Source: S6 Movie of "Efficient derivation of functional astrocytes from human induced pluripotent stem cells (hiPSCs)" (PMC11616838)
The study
The authors turn neural progenitor cells, made from human iPSC lines of healthy female donors, into astrocytes over 42 days (21 days in induction medium with 2% serum, then 21 days in serum-free medium with CNTF), and test the cells' markers, gene expression and function.

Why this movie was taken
It is part of the functional tests. It shows Day 42 cells from line BIOT.021, which the paper calls astrocytes, growing as a culture in one field. They are loaded with the calcium dye Fluo-4 (green, brighter when intracellular calcium rises) in the presence of probenecid, an anion transport inhibitor. No stimulus is described; the recording is of unstimulated cells. Live widefield-type imaging on an ImageXpress Nano with a FITC filter; the caption gives a 40x objective. One image per second for 5 min (301 frames). No clock or scale bar is visible in the supplied frames. Companion movies show the other line, Day 21 progenitors and 20x views.

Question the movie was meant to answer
Does intracellular calcium change over time in these unstimulated cells, and if so, in which cells, how often and with what spatial pattern?

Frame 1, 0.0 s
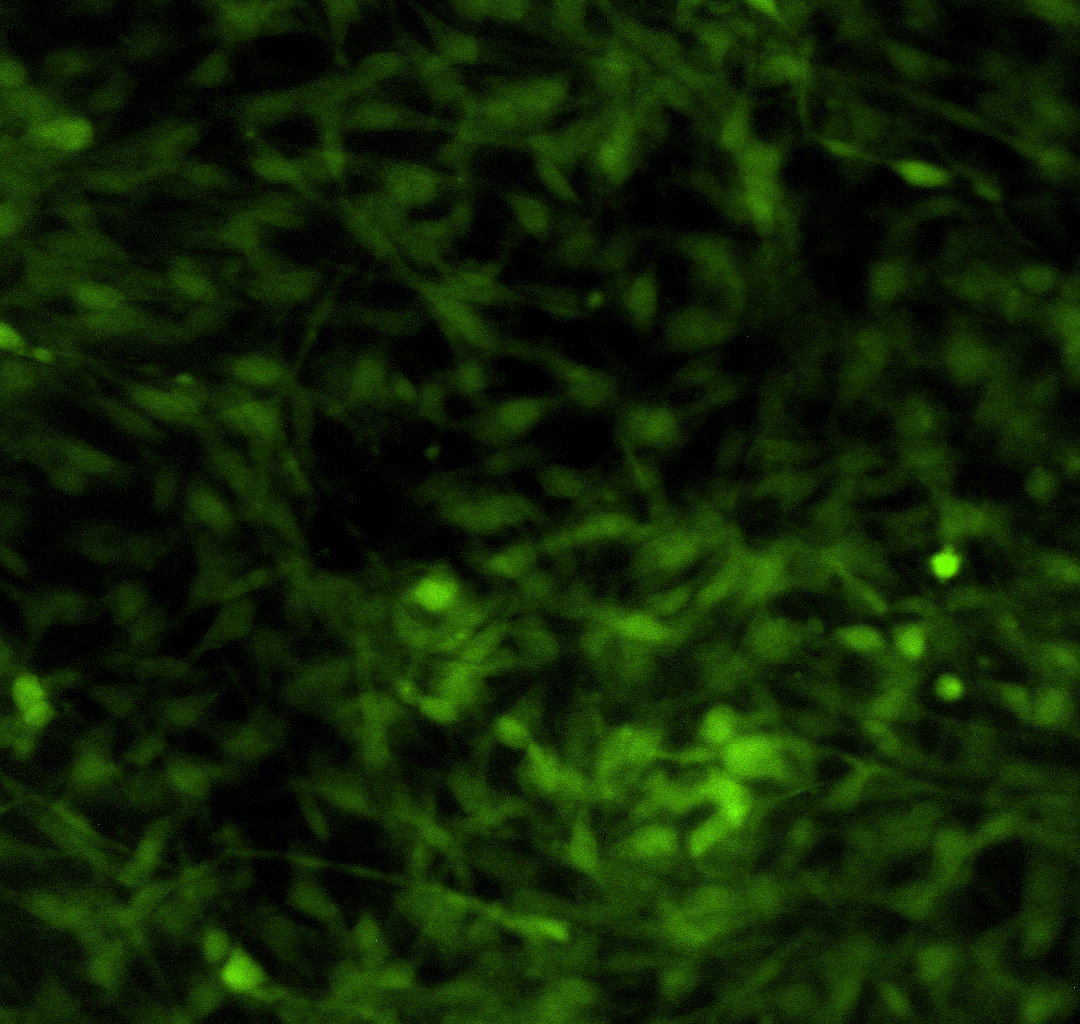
These human iPSC-derived cells, called astrocytes by the paper at Day 42, form a crowded, overlapping culture of mostly spindle-shaped and polygonal cells, with a few long, thin processes running across their neighbours. Shape alone cannot prove identity, and residual progenitors or neuron-like cells may be mixed in.

In astrocytes generally, resting cytosolic calcium is held near 100 nM by pumps in the ER and plasma membrane. Without any added stimulus, it can rise when IP3 receptors release ER calcium or when calcium enters through membrane channels; SERCA then refills the store. Gap junctions and released ATP can pass the signal to neighbours. Fluo-4 reports these rises, while probenecid slows the cells' export of the dye. The recording asks whether such events arise here spontaneously, and whether cells fire alone, together or in waves.

At this moment most somata carry a low, fairly even Fluo-4 signal, consistent with loaded cells near baseline. A cluster of cells, some scattered somata and a few compact round cells are brighter. They could be caught mid-transient, but heavier dye loading, greater thickness or, in the round cells, poor health would look the same. Fluo-4 is not ratiometric, so only change over time within each cell can separate these.

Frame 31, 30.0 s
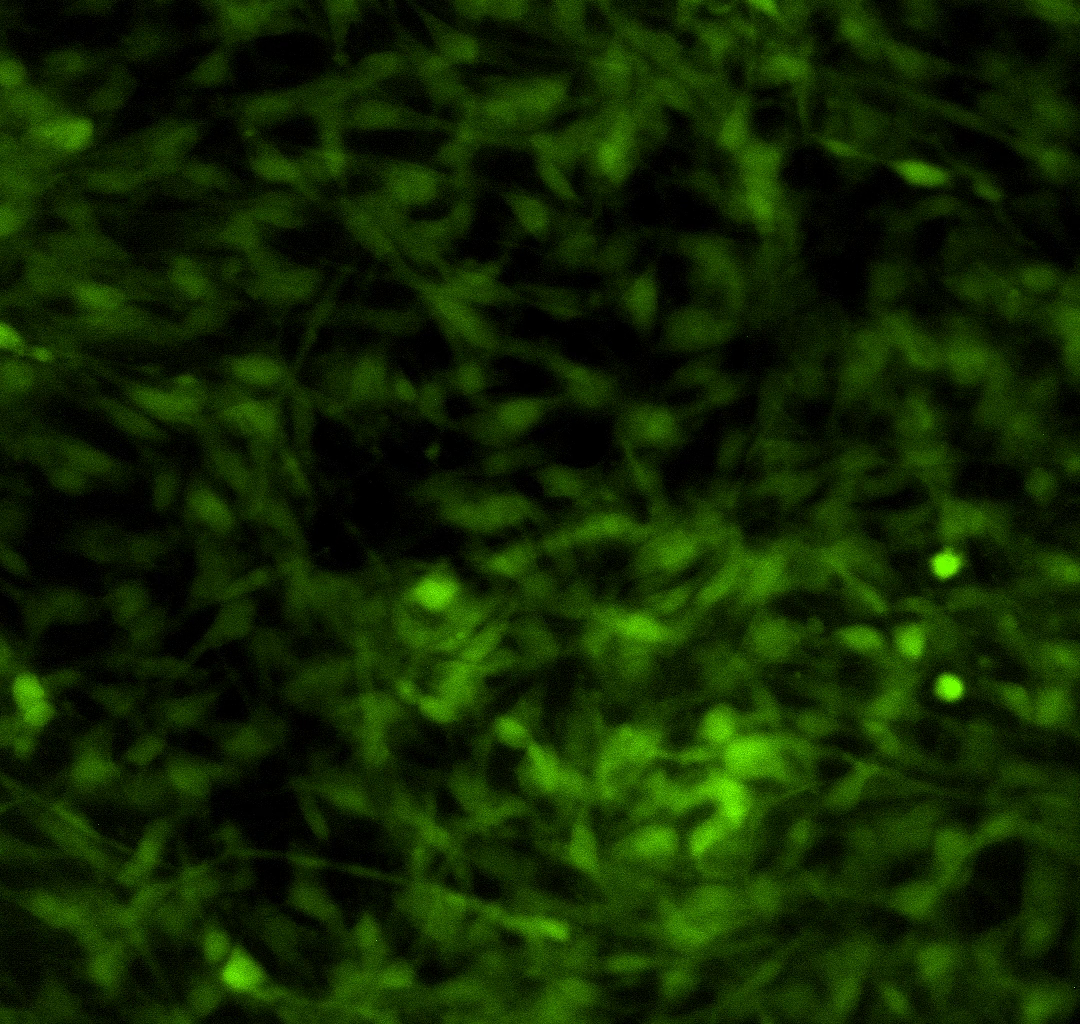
Calcium is rising gently in much of the culture and sharply in a few cells. The median soma gains about 7% Fluo-4 in 30 s, and more than a quarter gain over 10%. At the right side, the lower of two compact round cells climbs from about 5 to 17 s, reaches 1.6 times its starting signal near 25 s and is still high at 30 s, so release or entry outpaces clearance. Its rounded shape leaves stress, with failing pumps or a leaky membrane, as an alternative to normal signalling.

Well above it, flatter overlapping cells more than double their signal in sequence: one soma between about 8 and 18 s, then the adjoining cell between about 20 and 31 s, with a curved strip lighting up between them. That fits IP3-driven ER release spreading inside one flat cell or recruiting a neighbour; overlap hides the borders. A rounder soma just above this group loses a third of its signal in the first 15 s, so it was probably recovering from an earlier rise.

The large bright cluster changes little, which favours dye loading, thickness or stably raised calcium. No sharp front crosses the culture.

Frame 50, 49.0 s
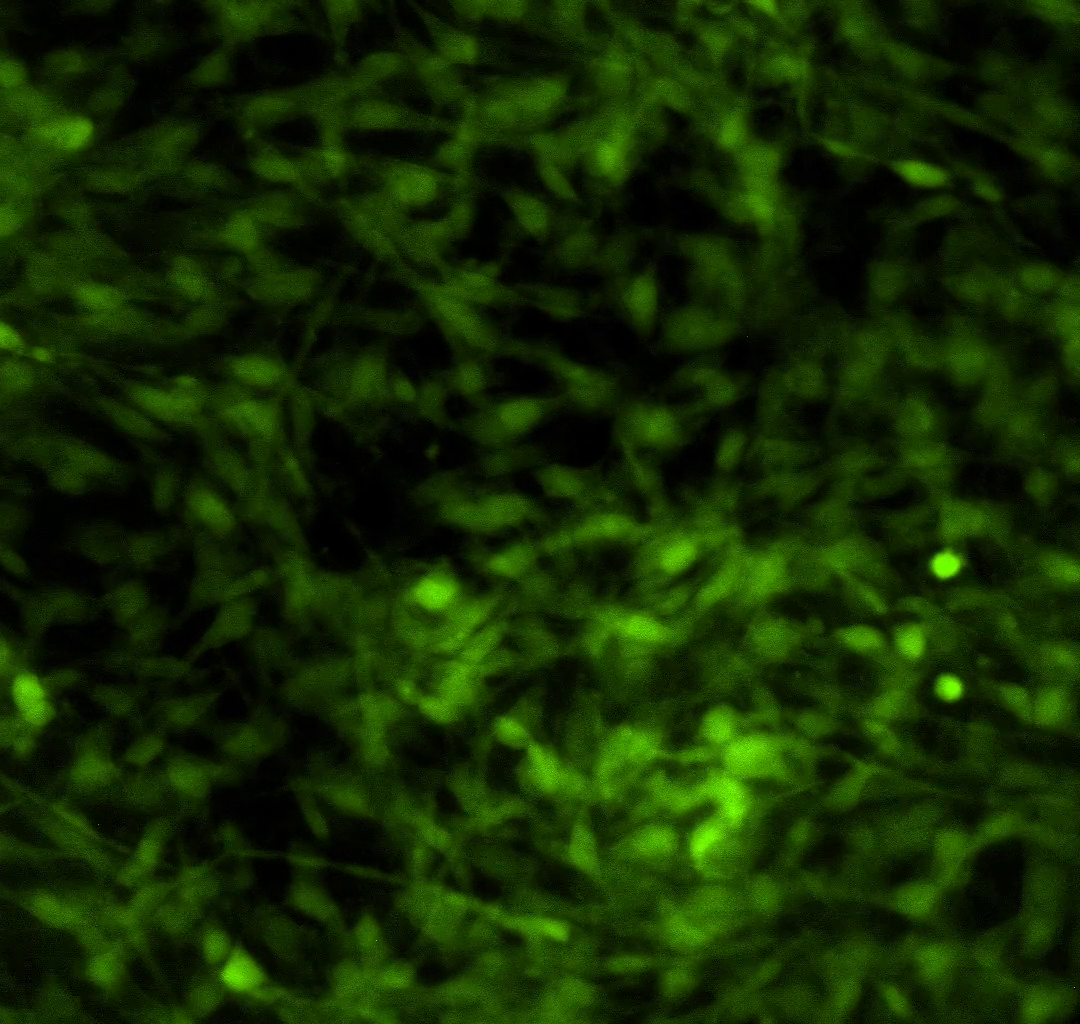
Spontaneous calcium activity is moving to other cells while the earliest ones begin to recover. The flatter cells above the compact round cell lose roughly a third to a half of their gain by 49 s, so their rise is reversible, probably store release followed by clearance through SERCA and plasma-membrane pumps, rather than a loading difference. The compact round cell is also past its peak and has lost nearly a third of its rise, which weakens a simple pump failure.

Among the overlapping cells above the large bright cluster, one oval soma climbs from about 30 s and is still rising at 49 s. A curved cell body at the lower edge of the cluster rises more steeply, mainly between about 35 and 44 s, so the cluster is not wholly static. A small elongated soma above the overlapping cells nearly doubles its signal. Slow IP3-driven release would suit these climbs, but calcium entry is also possible.

Behind these events the median soma has gained about 13% since the start and very few lose signal. The shared, gradual gain could be widespread low-level calcium, though a small lamp or focus drift would add to it.

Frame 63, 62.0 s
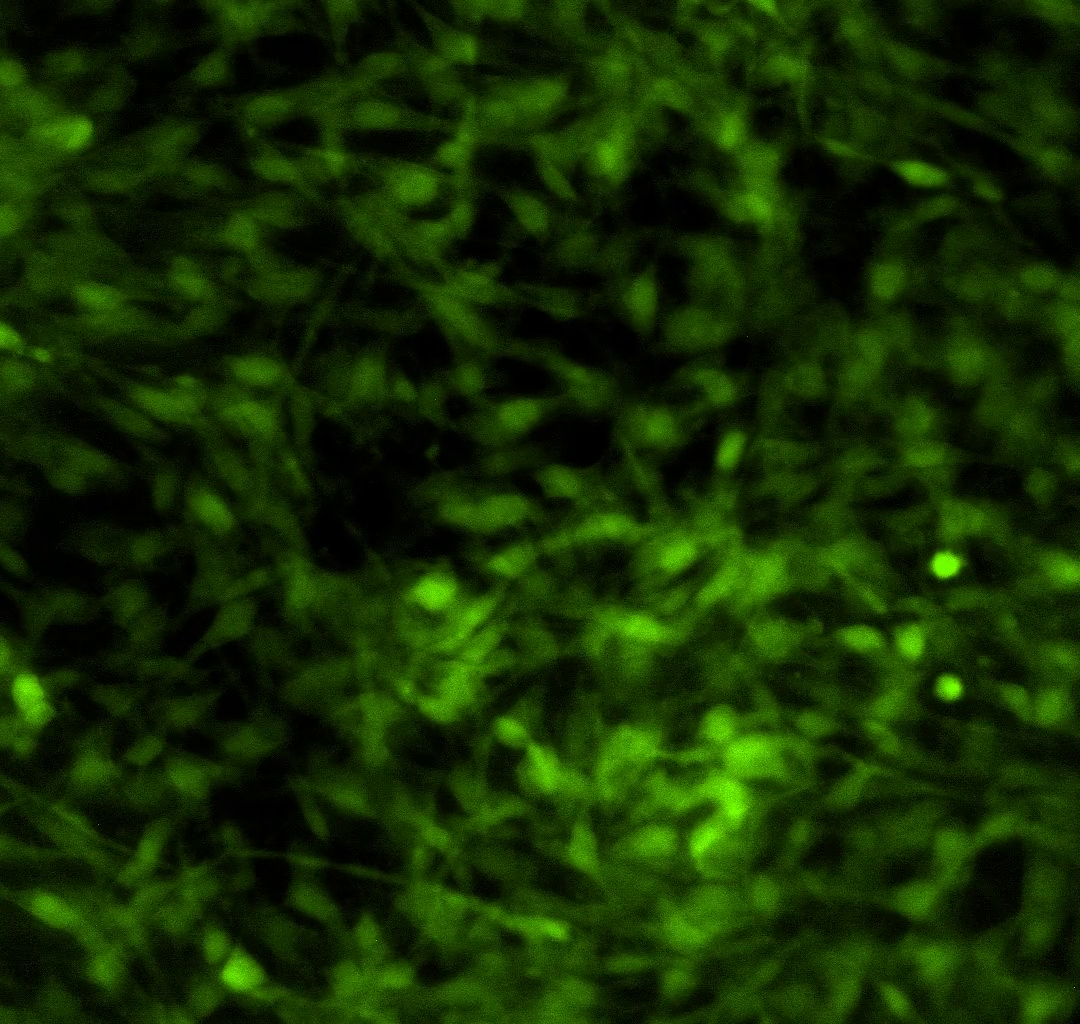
Calcium rises sharply in new, separate cells on top of the broad gain. A small elongated soma above the overlapping cells, already climbing at 49 s, rises most steeply between about 50 and 57 s and peaks near 60 s at about four times its starting signal. A soma immediately above it rises in the same seconds. A rounder soma farther up, several cell widths away, also rises between about 49 and 59 s and stays raised; it is the soma that was fading at the start, so it has risen again. An accelerating climb of this kind fits regenerative IP3-receptor release from the ER, with calcium entry as an alternative.

The near-coincidence suggests a shared trigger such as released ATP or local coupling, but chance is possible with so many cells active. A spindle-shaped cell near the lower edge of the culture brightens too, far from the others.

The oval soma that rose from about 30 s peaks near 53 s and dims slightly. The culture is not quiet: by 62 s about half of the somata are at least 20% above their starting signal, and the upper right part leads.

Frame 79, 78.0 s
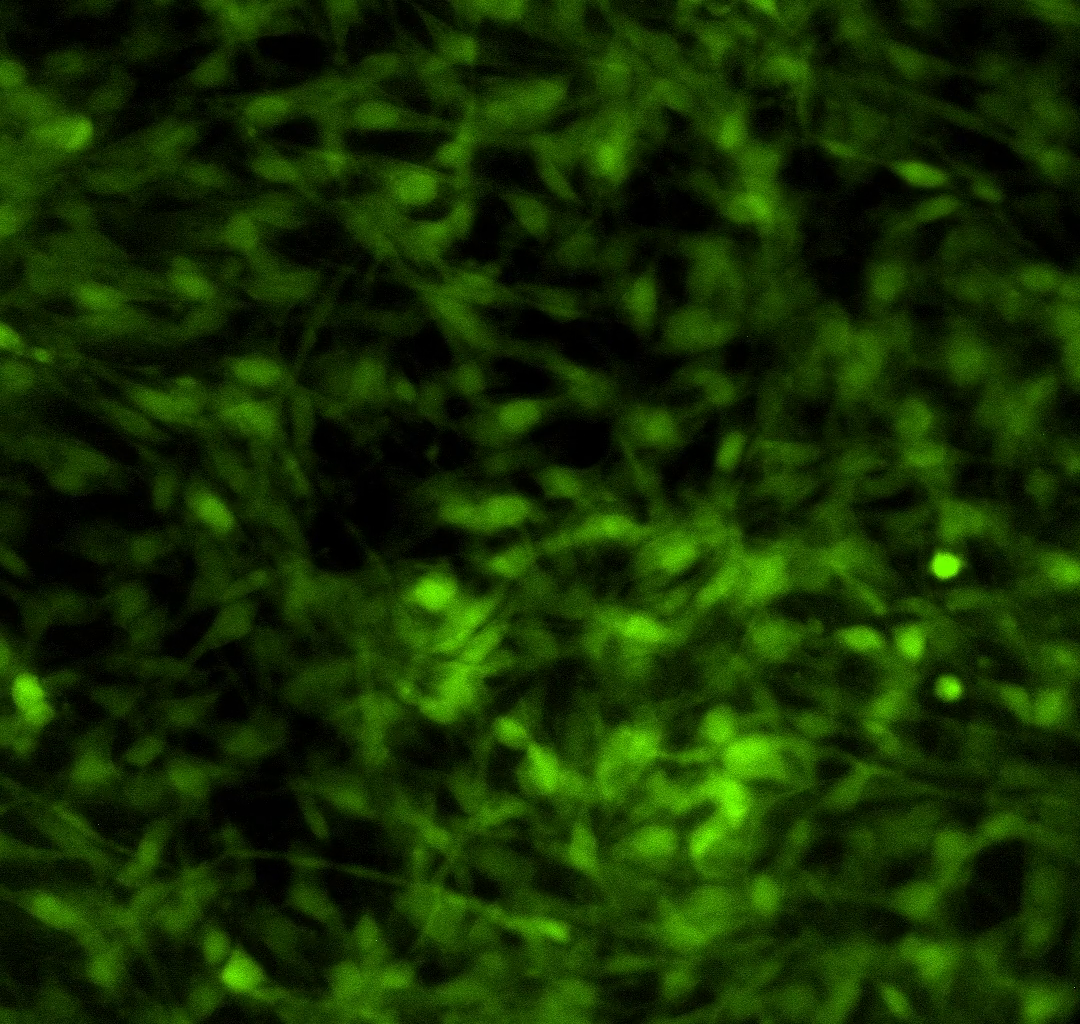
Calcium rises still outnumber recoveries across the culture. The small elongated soma that peaked near 60 s has lost about a quarter of its rise by 78 s, whereas the rounder soma farther up has faded only slightly. Rises of several seconds followed by much slower decay fit brief release or entry and slower removal through SERCA and plasma-membrane pumps, although Fluo-4's own buffering may prolong the decay.

Meanwhile, an elongated soma at the left end of the overlapping group brightens by about a third, and a small rounded cell below the bright cluster by about a quarter. A flat soma in the upper right part rises steeply from about 70 s, and the bright flatter cells left of the overlapping group climb more slowly. These sites start at different moments and no sharp front joins them, but the median soma is now about 27% above its starting signal, so many cells share a slow gain beneath the local events.

The lower compact round cell at the right side keeps losing signal smoothly and has given up nearly two-thirds of its rise. That fits slow calcium clearance or gradual dye loss, and its upper round neighbour remains bright.

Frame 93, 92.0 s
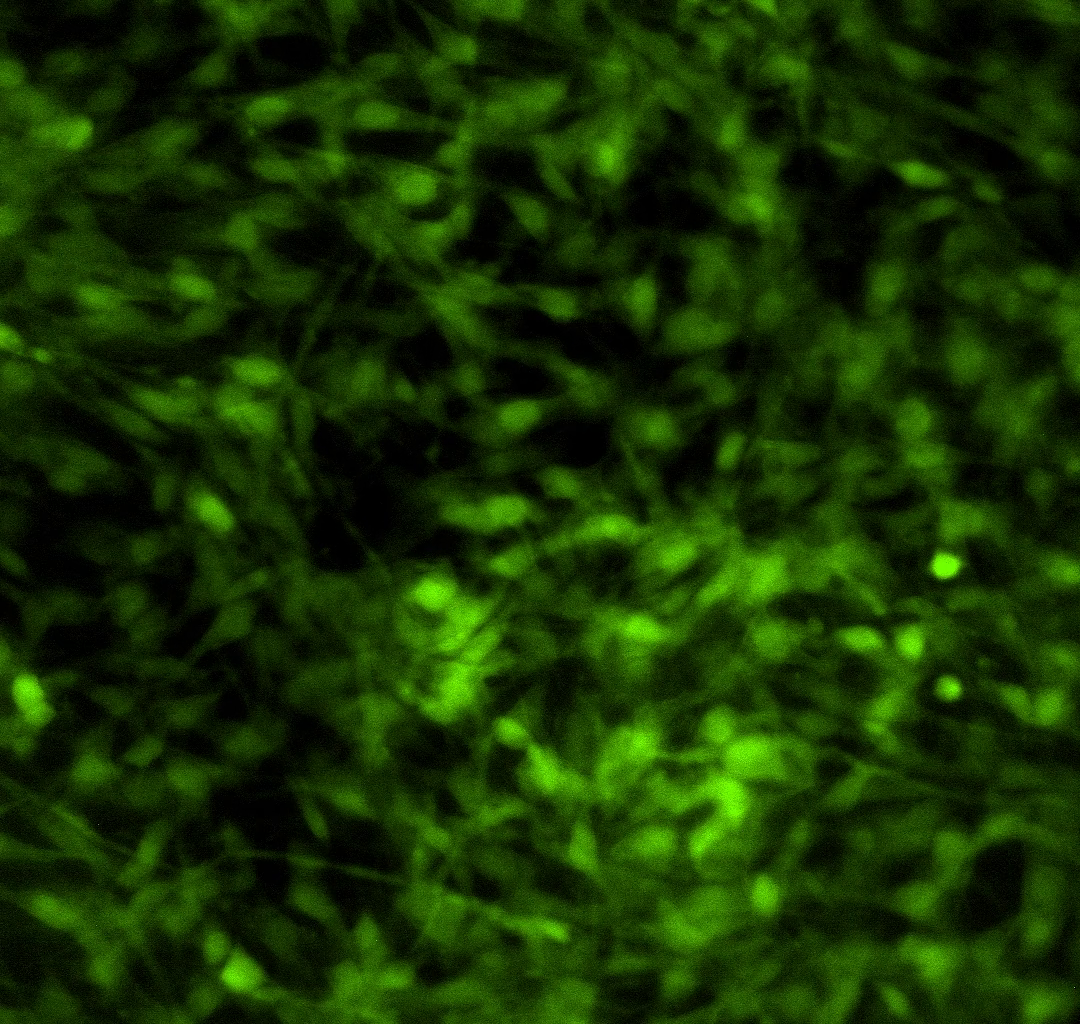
Calcium continues to build in many cells, with only a few transients finishing. The small rounded cell below the bright cluster climbs to a peak near 90 s, about twice its starting signal. The left end of the overlapping group crests at about 93 s, and the bright flatter cells farther left keep rising. These climbs of 20-30 s are slower than the steepest earlier rises and fit sustained low-level IP3-driven release or store-operated entry. Because the cells overlap, one spreading cell could look like several, so coupling is unproven.

Well above this group, beyond the dark gap, a small soma nearly doubles between 78 and 92 s, and a soma on the left side of the culture also rises strongly. By 92 s about four-fifths of the somata are at least 20% above their starting signal. This is a widespread, slow elevation with staggered peaks, not a few active cells in a silent field.

The small elongated soma that peaked near 60 s holds a shoulder here rather than fading steadily, so it is not yet near baseline. The lower compact round cell continues its smooth decline and approaches its starting level.

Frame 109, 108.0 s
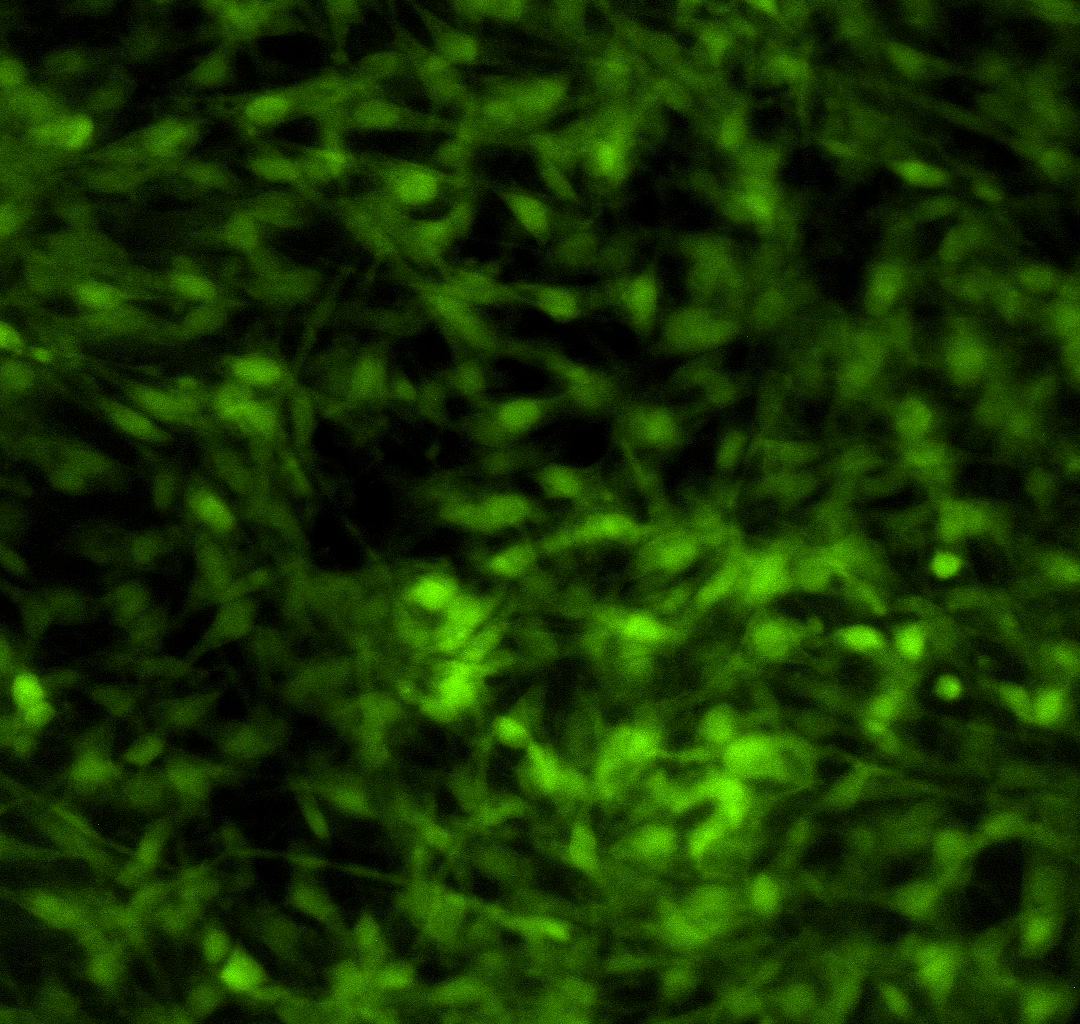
Calcium is still rising in more cells than it is falling, but recoveries are becoming common. The small rounded cell below the bright cluster dims after its peak near 90 s, and the elongated soma at the left end of the overlapping group falls after about 93 s, so both slow climbs were reversible transients, probably ended by SERCA and plasma-membrane pumps. The small elongated soma that peaked near 60 s has only about half recovered by 108 s, so its clearance is slow.

New rises appear in several separate places: somata in the upper part and on the left side, cells near the lower right edge, a crescent-shaped soma beside the dark gap at the upper right, and an oval soma between the overlapping group and the round cells. The right end of the overlapping group, climbing since the start, levels off.

The most abrupt change is a loss: the upper compact round cell, steady until about 96 s, loses about a quarter of its Fluo-4 in 12 s while keeping its outline. Rapid clearance is possible, but such a bright, rounded cell may instead be leaking dye through a failing membrane. Its lower neighbour has drifted back to its starting level.

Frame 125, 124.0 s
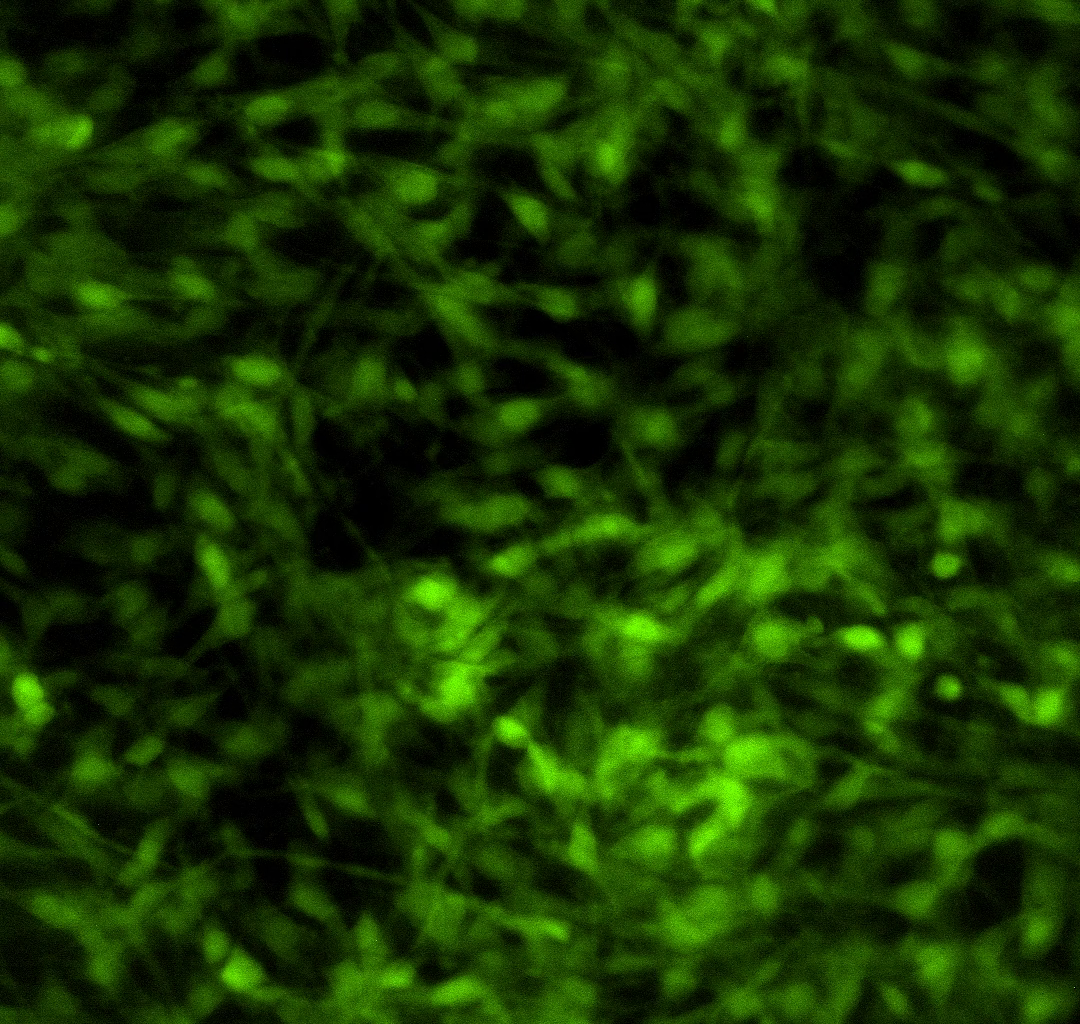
The shared calcium elevation is levelling off: nearly equal numbers of cells rise and fall, with the median soma about 43% above its starting signal. To the left of the bright flatter cells, an elongated soma doubles between 108 and 122 s and stays high at 124 s, while the soma just above it dims. A cell body just below it gains about a quarter over the same seconds, which could be a coupled neighbour or another part of the same cell. The climb within seconds fits IP3-driven ER release, with entry as an alternative.

In the upper right part, the flatter cells that fired at about 18-31 s fire again: their rounded soma and the adjoining cell rise together from about 116 s, with the curved strip between them lit once more. A repeat after roughly 95 s shows that the same cells, or a coupled pair, refilled and released again. A soma at the lower edge of the culture also rises.

The right end of the overlapping group begins to decline from its broad crest. Both compact round cells at the right side keep losing Fluo-4, and the lower one is now below its starting level, so dye loss becomes more likely there.

